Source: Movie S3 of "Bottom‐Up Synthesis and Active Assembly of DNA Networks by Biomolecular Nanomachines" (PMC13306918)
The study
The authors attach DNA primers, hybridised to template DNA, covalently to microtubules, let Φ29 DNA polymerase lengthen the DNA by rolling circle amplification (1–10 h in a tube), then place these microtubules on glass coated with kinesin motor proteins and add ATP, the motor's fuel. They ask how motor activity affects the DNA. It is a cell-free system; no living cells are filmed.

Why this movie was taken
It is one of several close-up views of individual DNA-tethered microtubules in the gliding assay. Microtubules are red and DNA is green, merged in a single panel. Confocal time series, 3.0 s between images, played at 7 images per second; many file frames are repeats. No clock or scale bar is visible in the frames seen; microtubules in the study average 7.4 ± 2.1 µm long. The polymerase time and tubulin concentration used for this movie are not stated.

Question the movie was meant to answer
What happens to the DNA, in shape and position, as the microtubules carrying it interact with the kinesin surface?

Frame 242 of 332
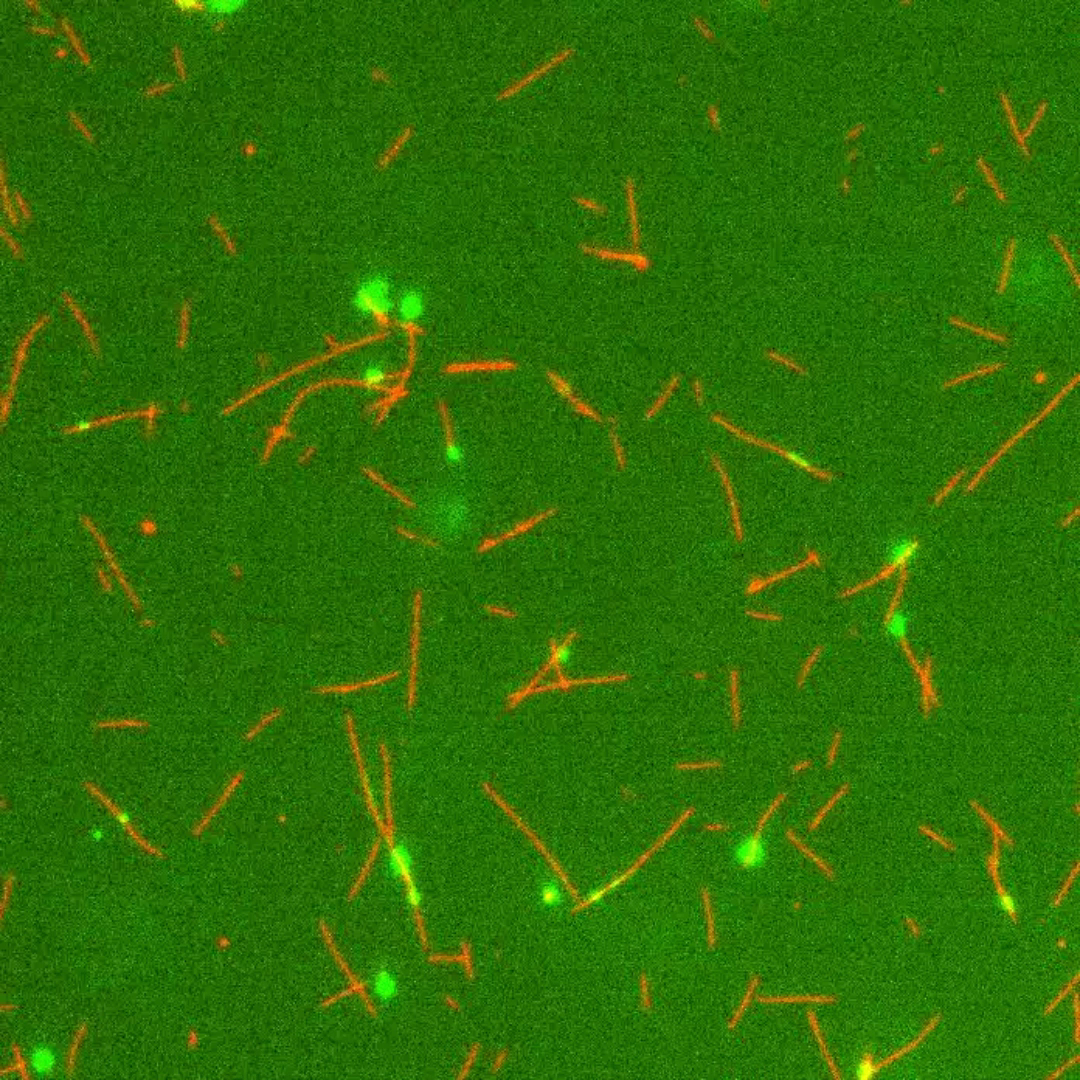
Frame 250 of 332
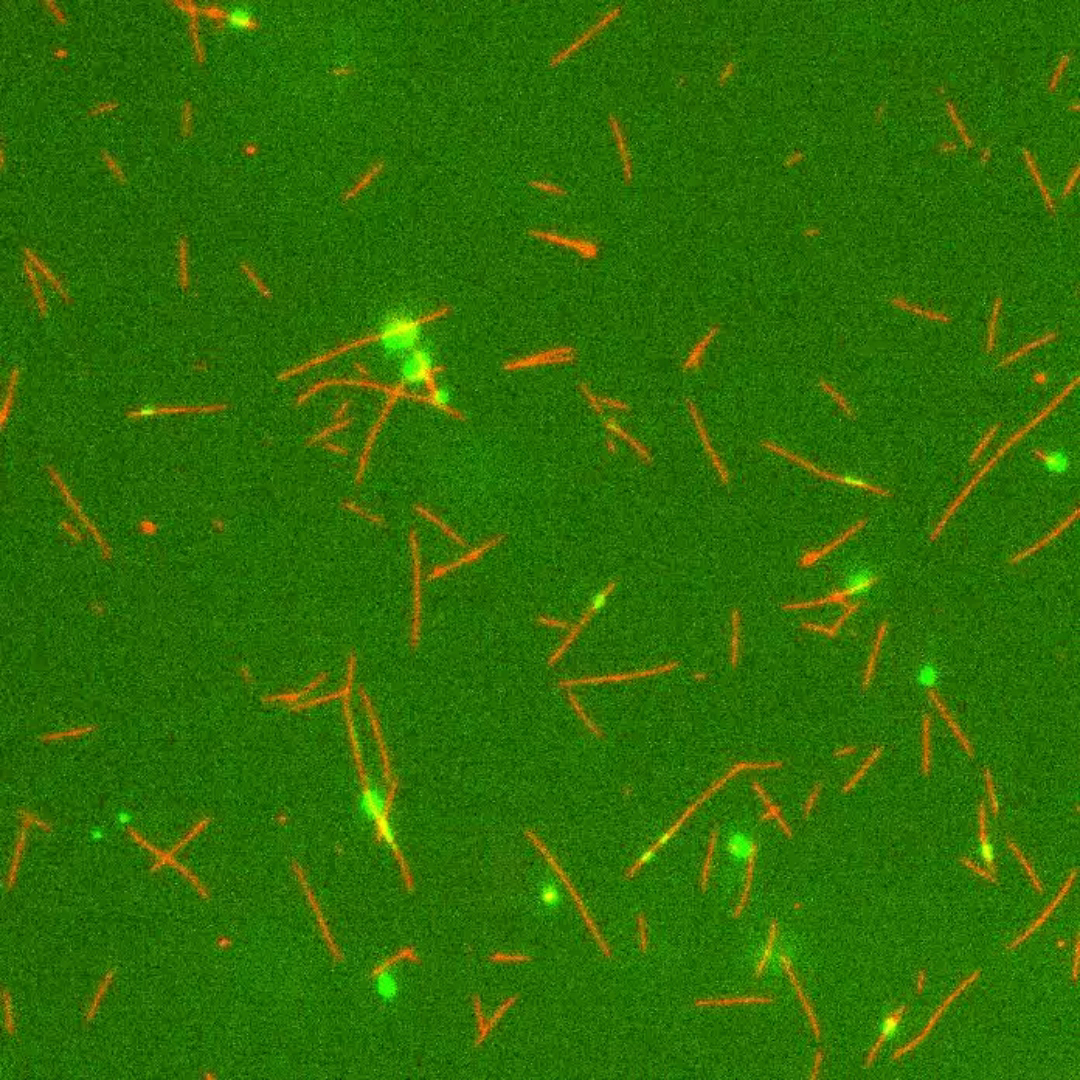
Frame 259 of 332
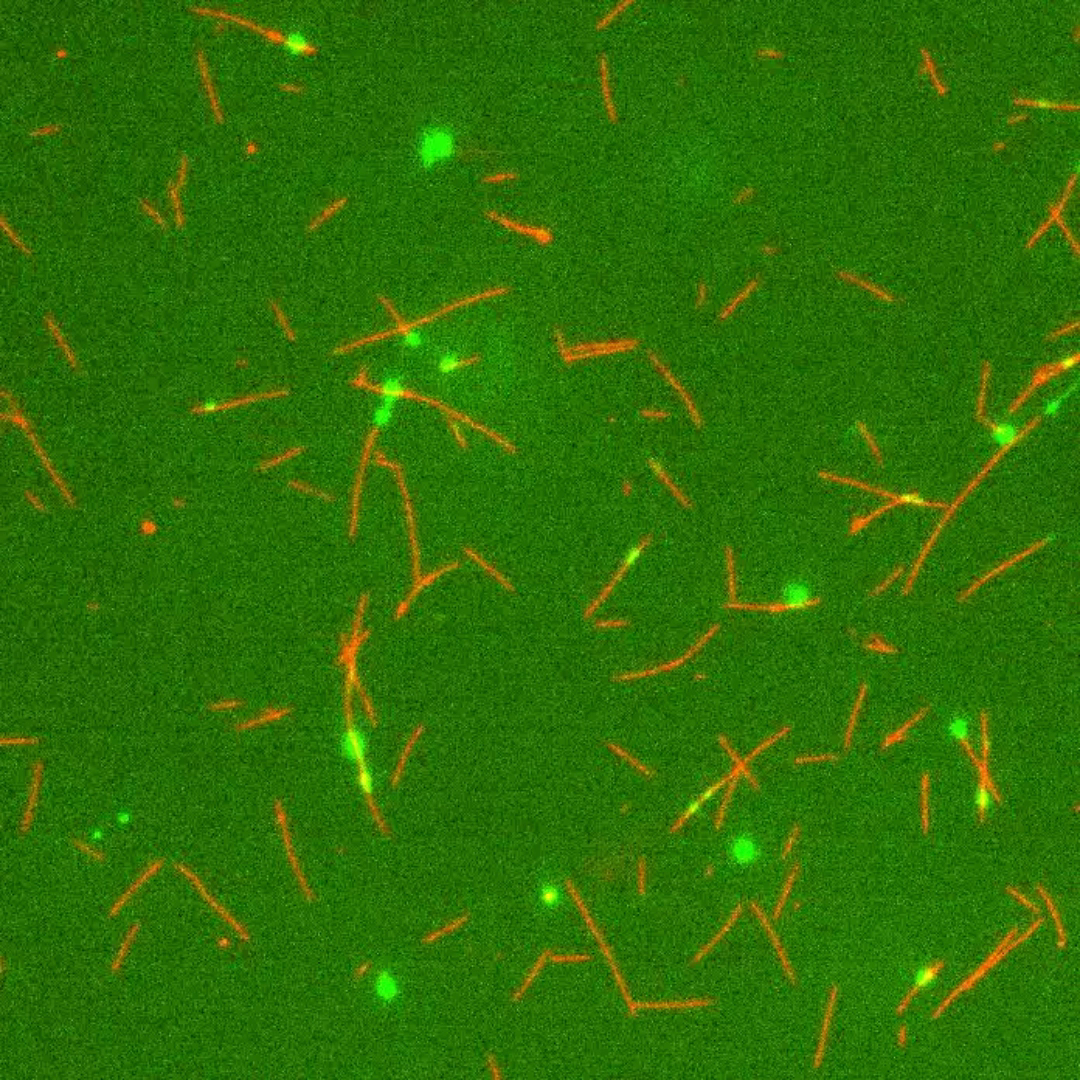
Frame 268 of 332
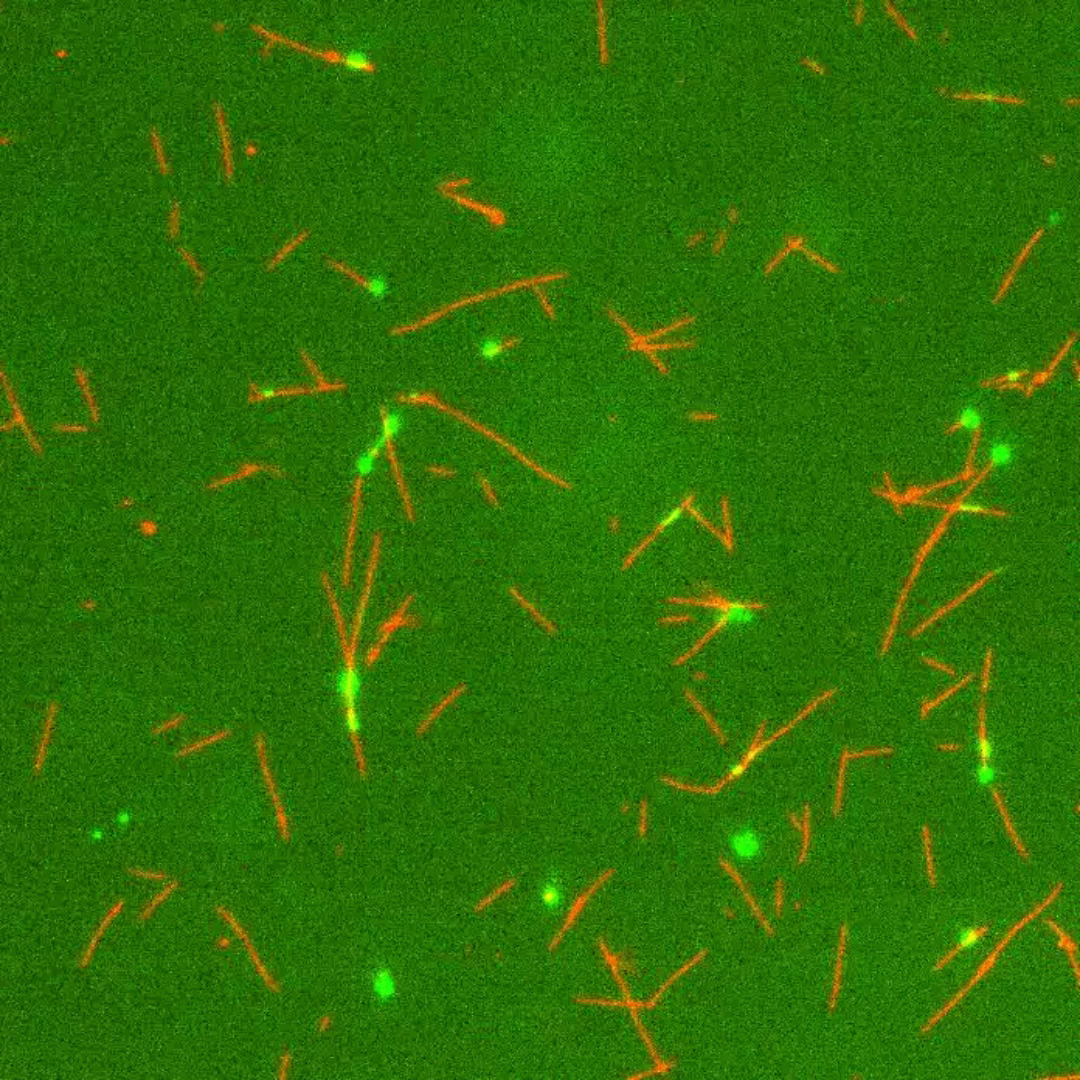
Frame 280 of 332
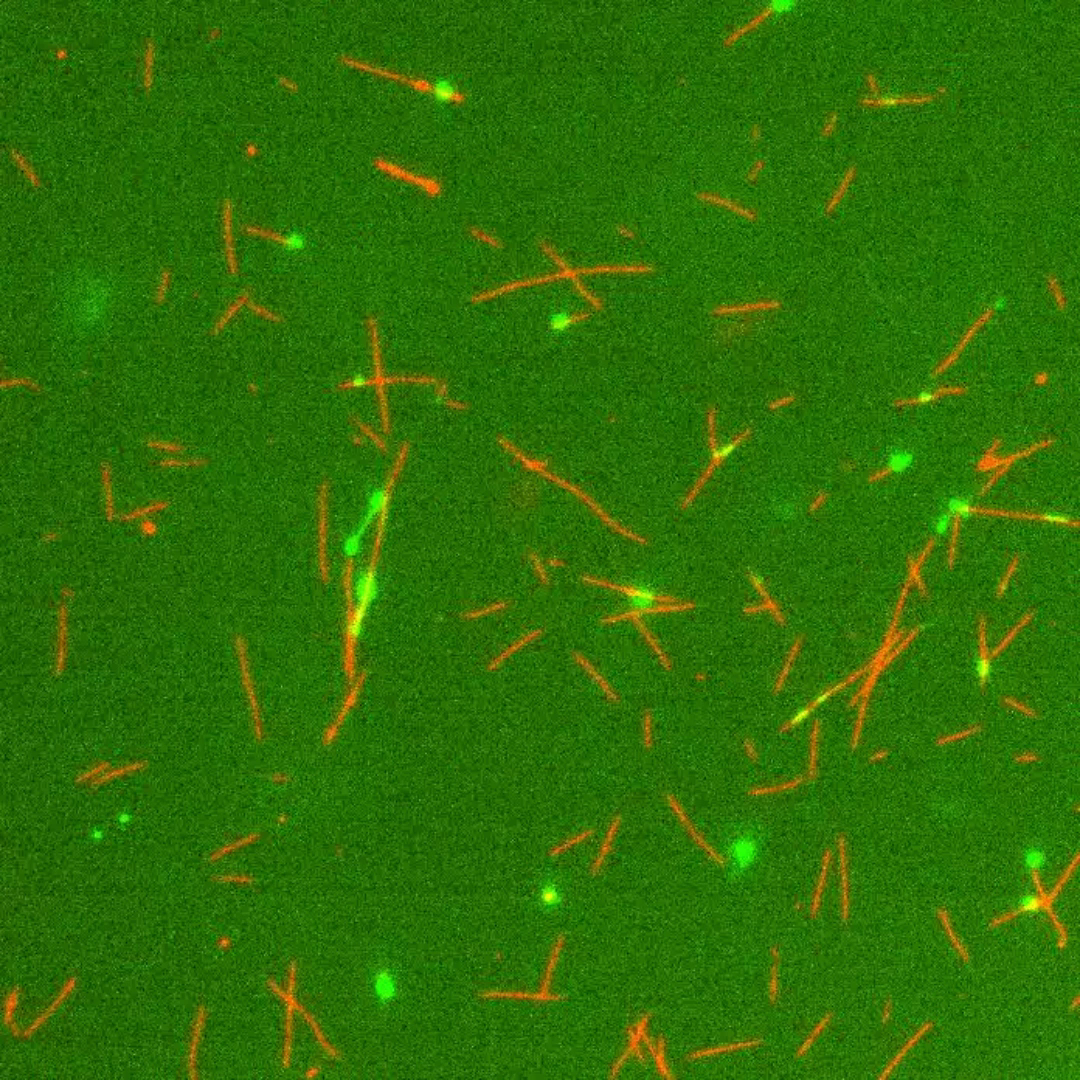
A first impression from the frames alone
First thread is drawn from a stationary DNA lobe that lets go when a microtubule's tail clears it. In frames 256, 259 and 265 the upper DNA lobe stays in one place to within about a pixel, while the curved microtubule slides through it from mid-shaft to rear end and the lower microtubule pulls the second lobe away. At 268 the curved microtubule's tail has passed, and the upper lobe jumps about 2.4 µm after the lower lobe. My earlier notes treated this as two microtubules pulling in opposite directions, but a lobe fixed to the curved microtubule should have moved with it. A lobe pinned to the glass or caught around the sliding filament, so that it ran along the shaft and dropped off the tail, fits better. That would be a sliding, topological linkage rather than a covalent tether (inference). Overlapping filaments and a balanced pull from two sides are alternatives.

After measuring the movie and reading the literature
DNA blob snags where two microtubules cross
In two events in one movie, a blob of DNA towed by one gliding microtubule paused for about 3–6 seconds where it crossed a second gliding microtubule and jumped away in the same 3-second interval in which the second microtubule's rear end passed; what held the DNA is untested.

In this assay kinesin pushes microtubules across glass while DNA lobes ride on them, often at the rear end. The first reader noticed one lobe standing still while a curved microtubule slid under it, then leaping away once that microtubule's tail had passed.

What is missing comes first. The cause needs faster imaging, knowledge of which filament lies on top, and a chance test for the timing; none could be run. No other movie gave a valid test, because my halt detector missed the known events.

The pixels bear out the observation. After removing repeated frames, the upper lobe moves about 2 px or less per step over 255, 259 and 263, then jumps 2.4 µm by 268; stuck spots exclude drift. At 255 the two lobes are not yet resolved, so the cleanest hold is one interval. The curved microtubule advances about 2 µm per image, and its rear end passes the lobe in the interval of release.

The history needs one correction. The lobe that arrives close to the curved microtubule belongs to a short microtubule and travels straight on. The lobe that splits is the rear lobe of the downward-moving microtubule: part is held at the crossing, part goes on, and the thread is drawn between them.

A second event in the same movie looks alike. A rear-end lobe pauses for one interval over a microtubule gliding right, moving 0.2 µm while a DNA mark on that shaft moves about 1.9 µm, so it is not fixed to that lattice. It jumps 3.5 µm in the interval when the rear end passes. So the jump coincides with tail passage in 2 of 2 events found.

Evidence also runs the other way. In the second event a thread stayed anchored near the crossing until 293, so release was partial and pinning to the glass is plausible. After the first event a faint speck stayed near a slow short microtubule, as a torn strand might. In the strict count 12 of 12 flagged transverse crossings were not held, 9 small lobes and 3 large, though the large ones took shorter steps.

The leading account, a filament acting as a sliding bar that lets go at its tail, is inference at about 0.4. The paper, the nearest work I opened, describes stretching and fibre breaking and calls microtubule-to-DNA interactions negligible; in the text and Figures 1 and 5 it does not describe this hold and jump. The older DNA-stretching papers could not be read. This is a two-event lead, not a mechanism.

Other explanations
1. Pinned to the glass or surface kinesin, filament incidental (about 0.3). For: static in the glass frame; event 2 thread stays anchored near the crossing until 293. Against: event 1 leaves no residue at the holding point and had none before; tail timing twice, though by-chance odds were not tested.

2. DNA-to-DNA link to a faint speck near a slow short microtubule trailing the tail in event 1, then torn; the paper's preferred kind of interaction (about 0.2). For: the speck appears beside the lobe in 263 and remains after release. Against: the lobe moved no more than about 2 px per step, the speck about 10. In event 2 the sliding shaft carries visible DNA, but some 70–95 px from the contact; fainter DNA nearer cannot be excluded.

3. Lobe fixed to the sliding filament and pulled equally from both sides (about 0.05). Against: it would move with the lattice.

4. Overlap or chance artefact (about 0.05). Repeats were removed; both lobes and thread are resolved in 259–280.

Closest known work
PMC13306918 (source, opened; the nearest paper I opened): same assay and movie. Same: DNA lobes drawn into threads by gliding microtubules, DNA caught between surface and microtubule, threads that break. Left as new: a lobe pausing at a crossing while that filament slides past it, and jumping in the interval of tail passage (2 events). The paper's remark that microtubules pass DNA unchanged is not contradicted: the filaments here did not slow; it is the DNA that paused.

PMC5792447 (opened by keyword search only): DNA-modified microtubules swarming on kinesin. It returned only references, including Diez 2003 (Stretching and transporting DNA molecules using motor proteins) and Dinu (Parallel manipulation of bifunctional DNA molecules). I could not read those two; they may already describe such slipping.

PMC6079095 (not opened): swarm control with DNA crosslinkers; a different question.

Nine searches found no report of the event, within open titles and abstracts only.

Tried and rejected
- That the stationary lobe had first ridden the curved microtubule: rejected; that lobe belongs to a short microtubule and passes through.
- Stage drift: excluded with stuck spots.
- Automated halt detector: 4 hits in this movie, none of them event 1 or 2, and none in S2. It fails its positive control, so its S2 negative is void. One hit (frame 293) led me to view the region of event 2.
- Crossing count: 63 flags, many of them the lobe's own filament, so not used as a rate.
- Stricter count: 9 of 9 small-lobe crossings pass at 27–35 px per step; 3 of 3 large-lobe crossings are not held, though with next steps of 20, 21 and 13 px against a 29.6 px median. It did not flag events 1 or 2, so it undercounts holds. One of the 3 coincides with a turn. A size effect is only a hint.
- Not run: chance test for tail timing; manual check of S2, S5, S6, S7 for holds.

